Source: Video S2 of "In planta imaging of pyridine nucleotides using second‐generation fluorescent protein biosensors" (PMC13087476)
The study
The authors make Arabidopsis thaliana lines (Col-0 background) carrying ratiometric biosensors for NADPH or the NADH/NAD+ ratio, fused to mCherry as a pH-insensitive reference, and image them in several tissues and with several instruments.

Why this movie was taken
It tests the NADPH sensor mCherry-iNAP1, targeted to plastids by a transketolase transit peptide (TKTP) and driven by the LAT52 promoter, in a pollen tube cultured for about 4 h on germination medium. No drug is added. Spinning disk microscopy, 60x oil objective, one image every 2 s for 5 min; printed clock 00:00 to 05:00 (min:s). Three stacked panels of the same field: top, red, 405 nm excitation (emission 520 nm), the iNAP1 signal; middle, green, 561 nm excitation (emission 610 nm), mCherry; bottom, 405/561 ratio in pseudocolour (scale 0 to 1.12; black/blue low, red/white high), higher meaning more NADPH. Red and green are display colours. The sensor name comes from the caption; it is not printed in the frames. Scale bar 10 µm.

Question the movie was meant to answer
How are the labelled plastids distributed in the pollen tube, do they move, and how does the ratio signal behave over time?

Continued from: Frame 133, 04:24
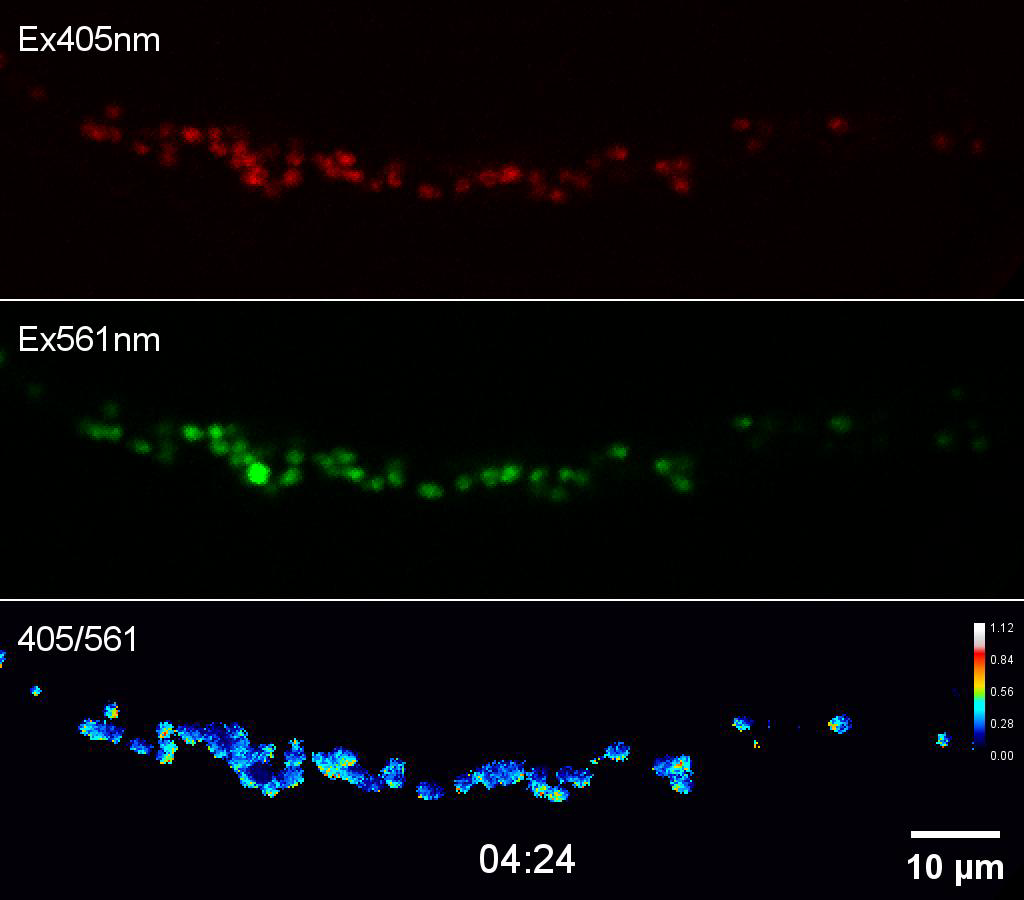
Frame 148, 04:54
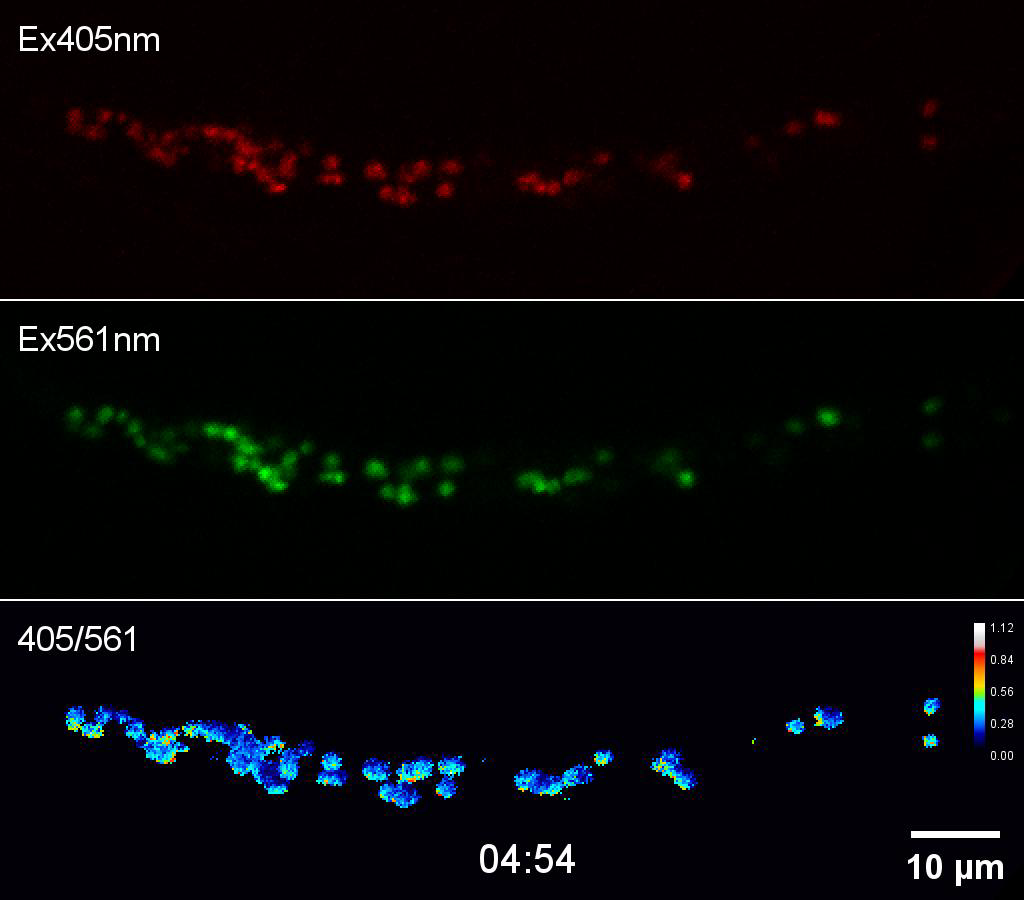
The pollen tube ends as it began, with its plastids in independent two-way traffic. At one end, a group enters from beyond the field and travels about 7 µm inward at 0.5 µm/s, meeting plastids moving outward, while the next cluster hardly shifts. At the other, an upper-side plastid runs outward about 10 µm from 04:34, slowing from as much as 0.8 to 0.2 µm/s, and stalls beside a nearly stationary plastid. A brighter one probably follows. Mid-file, plastids fill one gap and leave another a few µm farther out.

The mCherry-bright body stays parked within about 1–1.5 µm but dims, rebrightens by 04:40 and is indistinct again by 04:54, supporting movement through the focal plane.

High pixels flare in the stationary cluster as its mCherry blurs, then subside partly, favouring focus. The runner stays low and the population ratio steady, so plastid NADPH appears stable at rest, although without a drug the movie cannot test sensor responsiveness.

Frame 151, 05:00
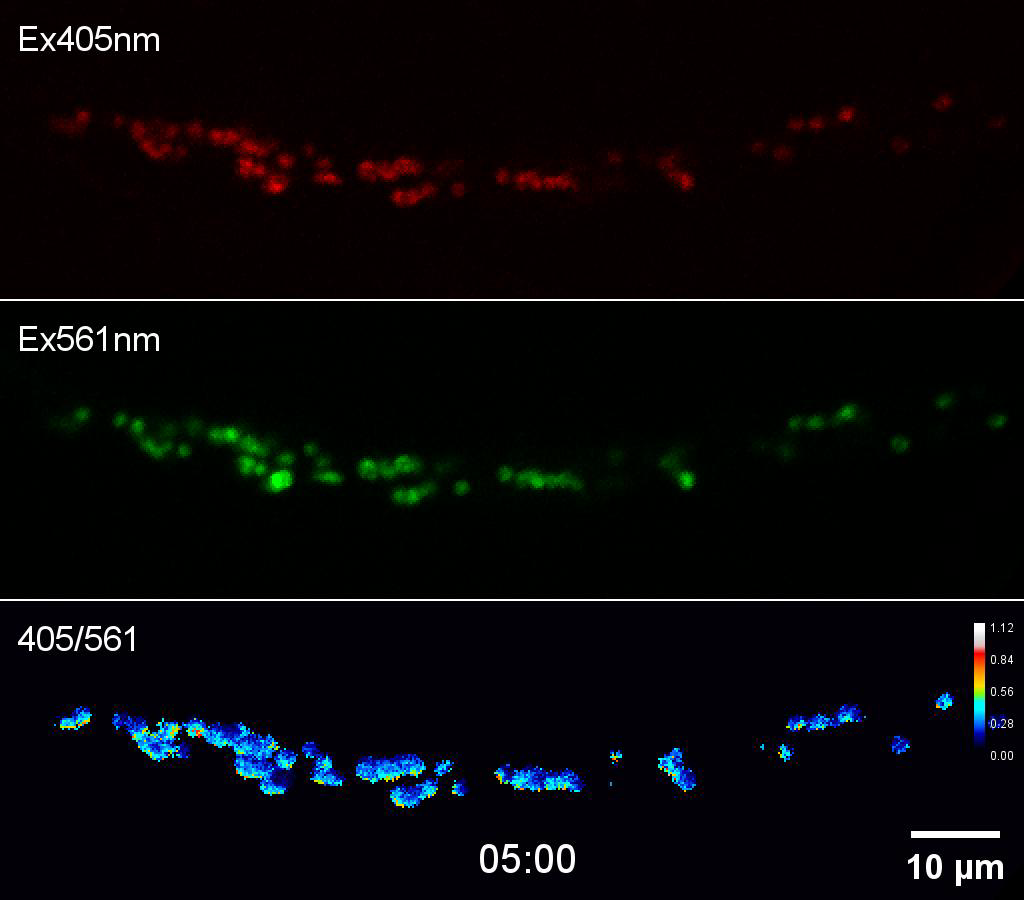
The pollen tube is still moving its plastids independently when the recording ends, with one run bridging the mid-file gap. A lower-side plastid covers about 6–7 µm in 6 s (roughly 1.1 µm/s) to reach the edge of the neighbouring cluster, and another appears to follow. Both clusters flanking that gap barely shift, which again favours separate motor engagement over bulk flow. Near one end, two plastids part: one moves inward about 3 µm, the other outward about 1.5 µm. A bright spot nearby resolves into two plastids, so its earlier brightness partly reflected overlap.

The mCherry-bright body becomes sharp again by 04:58, about 1.5 µm farther in, supporting movement through the focal plane. Its ratio is again about 0.14 even at peak brightness, so defocus does not explain it; sensor imbalance or low NADPH still could.

The runner shows no sustained ratio change, and most plastids still read about 0.15–0.4. The population median is about 0.26, only slightly above the 0.24 at the start, and the rise lies mainly in dim signal, so it need not mean more NADPH. Across 5 min, plastid NADPH therefore appears nearly steady despite continuous redistribution, within this sensor's untested sensitivity here.

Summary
The pollen tube moves its non-green plastids independently in both directions. This is probably run-and-stall transport by myosin on oppositely oriented actin cables, although neither was labelled. At 00:00, most plastids formed clusters along about 75 µm. By 00:38 they moved individually at about 0.1–0.7 µm/s, and by 01:04 one exceeded 1 µm/s. A large mCherry-bright body, probably seen moving outward at 00:12, came into focus at about 00:54–01:04 and was hauled the other way along the file. It slowed by 02:08 and was parked by 02:26 while its neighbours kept moving. One plastid overtook it by 03:10, reached at least 1.5 µm/s by 03:20, had nearly stopped by 03:30 and ran again by 03:42. The large body disappeared around 03:42 and reappeared from 04:02–04:06, consistent with movement through the focal plane. Clusters repeatedly split, merged and reopened gaps until 05:00. Most plastids stayed near 0.15–0.4 in ratio, suggesting that supply and use of plastid NADPH stayed balanced. In growing Arabidopsis pollen tubes the main supply is NADP-malic enzyme, with the oxidative pentose phosphate pathway as a second source [PMC9763403]; this movie does not test either.

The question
Distribution is answered clearly for this focal plane: the sensor marks discrete plastids in a clustered, changing file (00:00, 02:50, 05:00). The tip was never identified, so zonation and growth direction remain unknown. Movement is also answered clearly: plastids move individually, in both directions, with stalls and bursts (00:38, 01:04, 03:20, 03:30). Opposing motion beside nearly stationary neighbours excludes drift of the whole tube. The NADPH question is answered partly. The population median moves only from about 0.24 to 0.26 between 00:00 and 05:00; well-lit plastids show no steady trend after the first minute, and the paper's iNAP4 and SoNar pollen tube movies creep up by a few percent too, so slow bleaching or focus is a likelier cause than rising NADPH. Edge pixels, focus and overlap limit single-plastid values, this is one tube, and without a drug sensor responsiveness was not tested.

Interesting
1. The large mCherry-bright body reads about 0.15 whenever it is sharp and isolated (01:20, 02:50, 05:00), against about 0.26 in other plastids. Its iNAP1 signal is also the tube's strongest, so sensor is present but mCherry is disproportionate. It could be NADPH-poor or contain degraded or aggregated sensor. I am confident about the pattern, but not its cause. Its mCherry saturates the display, but clipping would raise a ratio, not lower it. A small bright body was equally low at 01:34 but rose to about 0.25 by 02:08 as a neighbour overlapped it, so it is weaker evidence. In situ calibration, a ligand-insensitive control and a stromal marker would help.

2. Plastids within a few µm move at very different speeds (02:26, 03:20). Individual motor engagement or tethering is likely (moderately to highly confident), though the motors are inferred. Actin co-imaging, low-dose latrunculin and myosin mutants could test this.

3. One plastid can be followed for about 44 µm from 03:00 until it leaves view near 03:44. Once sharp, it keeps a ratio near 0.35 while its speed varies from about 0.3 to 1.8 µm/s. Ratios therefore travel with individual plastids rather than with place or speed. Real NADPH differences, sensor maturation or depth could each explain this (low confidence in which). Fast z-stacks with a ligand-insensitive control would distinguish them.

